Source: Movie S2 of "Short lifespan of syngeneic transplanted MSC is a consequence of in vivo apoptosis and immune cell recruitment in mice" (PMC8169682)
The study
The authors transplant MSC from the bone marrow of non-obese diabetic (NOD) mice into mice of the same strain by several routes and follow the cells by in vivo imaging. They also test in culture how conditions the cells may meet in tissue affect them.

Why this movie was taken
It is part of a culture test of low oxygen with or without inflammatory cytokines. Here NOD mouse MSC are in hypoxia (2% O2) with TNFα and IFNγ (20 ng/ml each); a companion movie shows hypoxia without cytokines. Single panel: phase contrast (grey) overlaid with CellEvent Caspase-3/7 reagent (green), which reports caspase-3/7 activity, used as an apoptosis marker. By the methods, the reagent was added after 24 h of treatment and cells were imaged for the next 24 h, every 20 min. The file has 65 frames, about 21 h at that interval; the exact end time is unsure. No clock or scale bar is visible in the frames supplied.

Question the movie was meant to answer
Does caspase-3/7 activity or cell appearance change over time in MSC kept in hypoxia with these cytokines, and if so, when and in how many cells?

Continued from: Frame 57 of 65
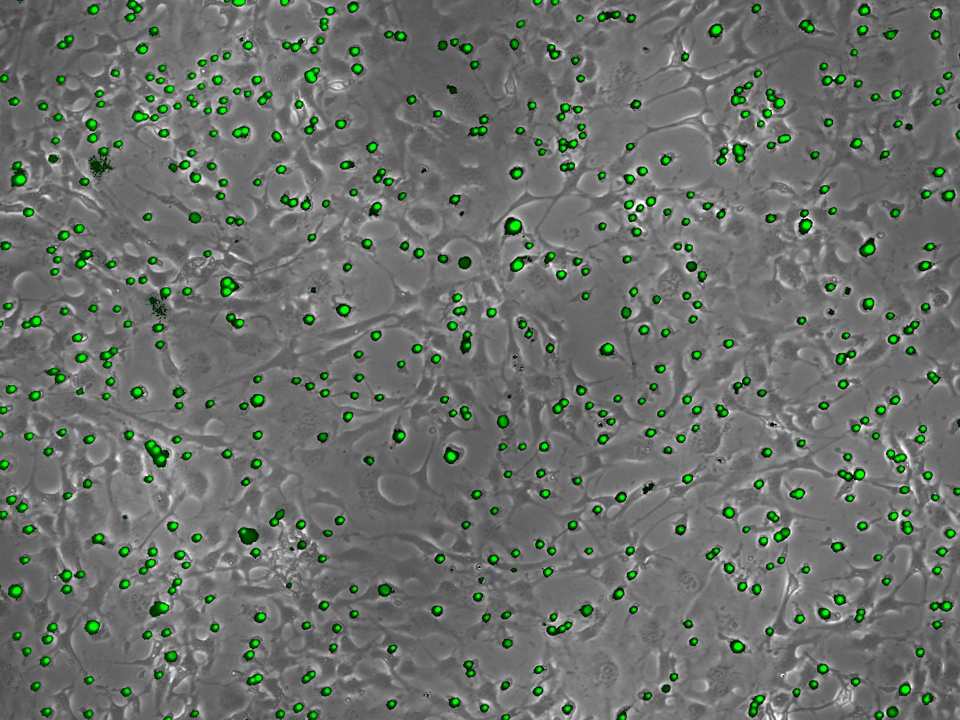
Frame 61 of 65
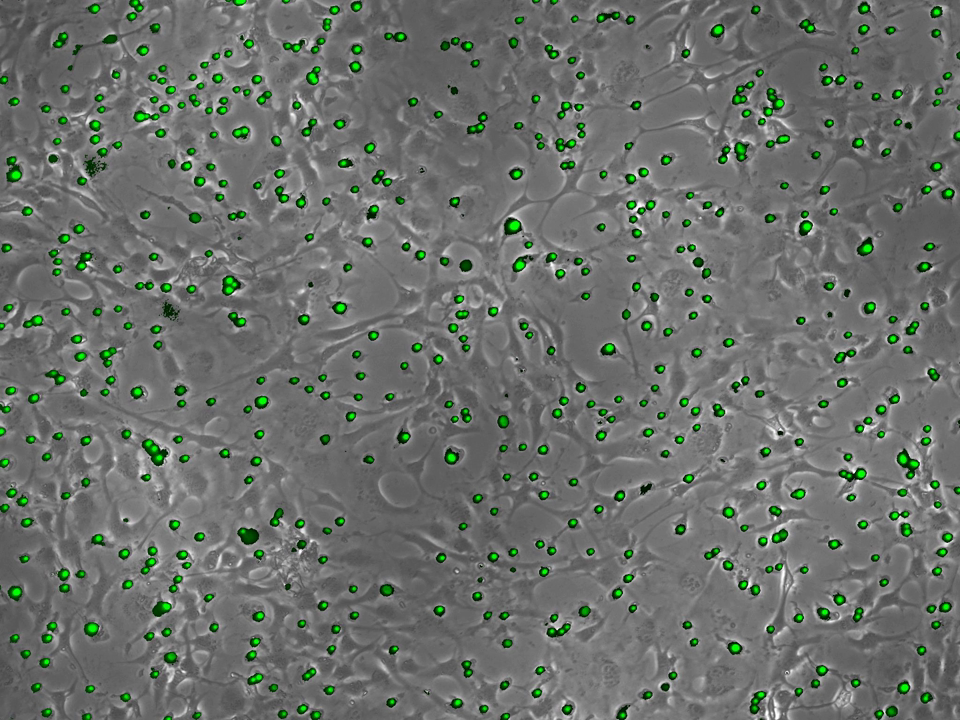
A few surviving MSC still activate executioner caspases over these 80 minutes, with at least three separate new deaths against a total of about 530-580 positive bodies. On the right, a wrinkled, reporter-negative cell becomes a ragged positive body within 20 minutes and a compact one 20 minutes later. Lower on that side, a stretched cell turns increasingly refractile, and a large, bright positive body then appears there within 20 minutes, probably as it collapses. Near the upper left, weak reporter has just appeared in an elongated body with small specks trailing nearby, suggesting another slender cell is dying.

A star-shaped cell on the right stays drawn out into thin strands around a dim reporter speck. The speck was there for hours before this interval, so it is probably an attached or engulfed fragment and not a sign that this cell has activated caspases.

The broad, weak body in the lower left has been positive since the start and has slowly widened rather than condensed, so it and the old discs are early corpses. Spread, negative cells with clear multi-nucleolar nuclei still persist, so some cells have lasted through the wave without detectable caspase activity.

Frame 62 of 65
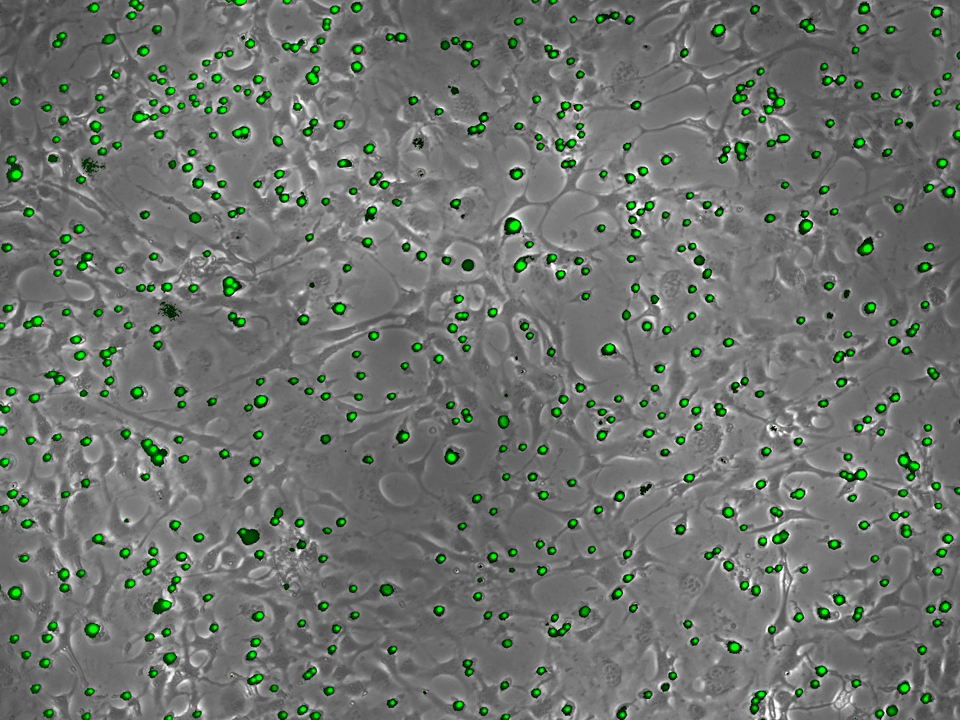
One more MSC has probably begun activating executioner caspases in these 20 minutes, but the total stays at about 530-580 positive bodies. Above centre, a nucleus-sized, speckled patch of weak reporter appears where there was none, and pale retraction-like edges now surround it. This fits dye just becoming detectable on the DNA of a cell beginning to contract, although a clump of debris settling there cannot be excluded.

Cells that activated earlier continue to condense. The weakly positive elongated body in the upper left is now more compact, and its trailing specks are gone, consistent with chromatin drawing together. The large body on the right has shrunk into smaller adjoining bodies, supporting collapse and nuclear break-up.

The star-shaped cell loses its outline within this interval and contracts into bright, refractile folds. It has no nuclear reporter, only the dim speck it already carried, so it may be collapsing ahead of signal, but its fate is open. The old corpses in the lower left and left of centre are unchanged, while neighbouring spread cells keep recognisable, reporter-negative nuclei.

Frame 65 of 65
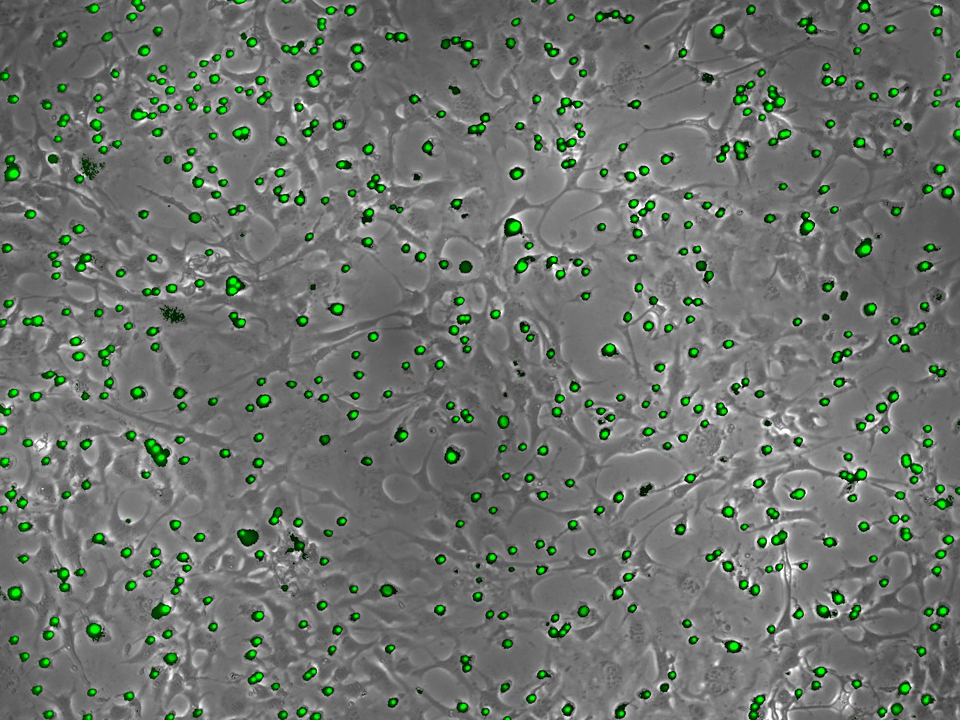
The last interval settles one open case: the MSC above centre was dying, not gathering debris. Within 20 minutes its speckled patch becomes a compact, bright caspase-3/7-positive body inside a cleared, rounded pocket, and it persists. The star-shaped cell on the right stays contracted and refractile without nuclear reporter; its dim speck is an old one, so caspase activation there is not shown. Death is still trickling on. In the last 20 minutes reporter spreads irregularly at the right edge where a cell had been wrinkling, a speckled patch appears over a star-shaped cell at the upper right, and a spread cell near the left edge rounds into a refractile, still negative body.

Over about 21 h, positive bodies rose from roughly a dozen to about 525-600, mostly in a wave about 2.5-6.7 h into imaging, with a near-plateau from about 8 h. Fragments and touching bodies make this an imperfect cell count. Spread, reporter-negative cells with recognisable nuclei remain, so susceptibility clearly varies. The companion culture in hypoxia without cytokines reaches only about 35 positive bodies and shows no such wave, so low oxygen alone does not explain the deaths.

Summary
Mouse MSC began as a nearly confluent layer of spindle-shaped and broad, flat cells after about a day in 2% oxygen with TNFα and IFNγ. About a dozen caspase-3/7-positive bodies rose only to about 30 by 1 h 40 min. Apoptosis then swept the layer, reaching about 230-245 bodies by 4 h 20 min, about 400 by 5 h 40 min and 500-530 by 8 h. A trickle of deaths, soon fewer than 3 clear new ones per hour, continued to about 21 h, ending at about 525-600 bodies.

Many dying cells contracted or blebbed, gained reporter over the nucleus, then condensed within 20-40 minutes, consistent with executioner caspases cutting cytoskeletal and nuclear proteins. Collapse sometimes preceded detectable signal by an hour, and one rounded body stayed negative for over six hours. Corpses persisted without obvious clearance, while the spindle streams thinned into strands and open spaces. Some spread, reporter-negative cells kept recognisable nuclei. Death-receptor signalling is a plausible trigger: in a human neuroblastoma line, TNFα and IFNγ together, but not singly, induce apoptosis and caspase-8 activity (PMC5874661). Nitric oxide is another candidate. The movie does not show the trigger.

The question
Yes: caspase-3/7 activity and appearance both change strongly. The movie answers clearly that they change and when, but only partly in how many cells. Few bodies are positive in frames 1-6. Most of the rise falls between frames 8 and 21 (about 2.5-6.7 h into imaging, 26-31 h of treatment), is steepest around frames 13-15, and is near a plateau from frame 25 through frame 65. Frames 33 and 65 show the thinned layer and remaining spread cells.

The 525-600 final bodies suggest loss of a large share of the layer, but fragments, overlap and an uncounted starting population prevent a percentage. The companion culture in hypoxia without cytokines holds about 15-20 positive bodies for its first 10 h and only about 30-35 later, with its layer intact. The cytokines therefore account for most of the death under hypoxia. Each condition is one field, and whether hypoxia is needed as well requires cytokines in normal oxygen.

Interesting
1. Deaths cluster within a few hours across the field. The cells may cross a shared threshold, perhaps through accumulating nitric oxide or caspase-8. I am confident of the wave but unsure of its pathway; dye loading and imaging stress are unlikely because the companion culture shows no wave. Test iNOS inhibition, caspase-8 inhibition, fresh medium and each cytokine alone.

2. Slender cells seem to die earlier, while some broad cells die late or persist; some slender cells also die late. This could reflect cell state or subtype; confidence is moderate, because vacated areas can resemble flat cells. Track single cells from before treatment, and measure cytokine receptors, anti-apoptotic proteins and viability.

3. Weakly positive bodies that never condense are mostly not new deaths. The disc left of centre and the one farther right date from frame 2, and the broad lower-left body from frame 1. All slowly widen and brighten, the last more than fourfold in area, as old corpses might while swelling or taking up dye. Two later discs, near the centre from frame 35 and on the left from frame 50, did arise during the movie and shrink only slightly, so activation and condensation can separate. Speckled patches on the left persist from frame 2 to 65 and may be debris, dye particles or engulfed fragments. Test with ATP sensors, nuclear and membrane-integrity dyes, and labelled corpses.

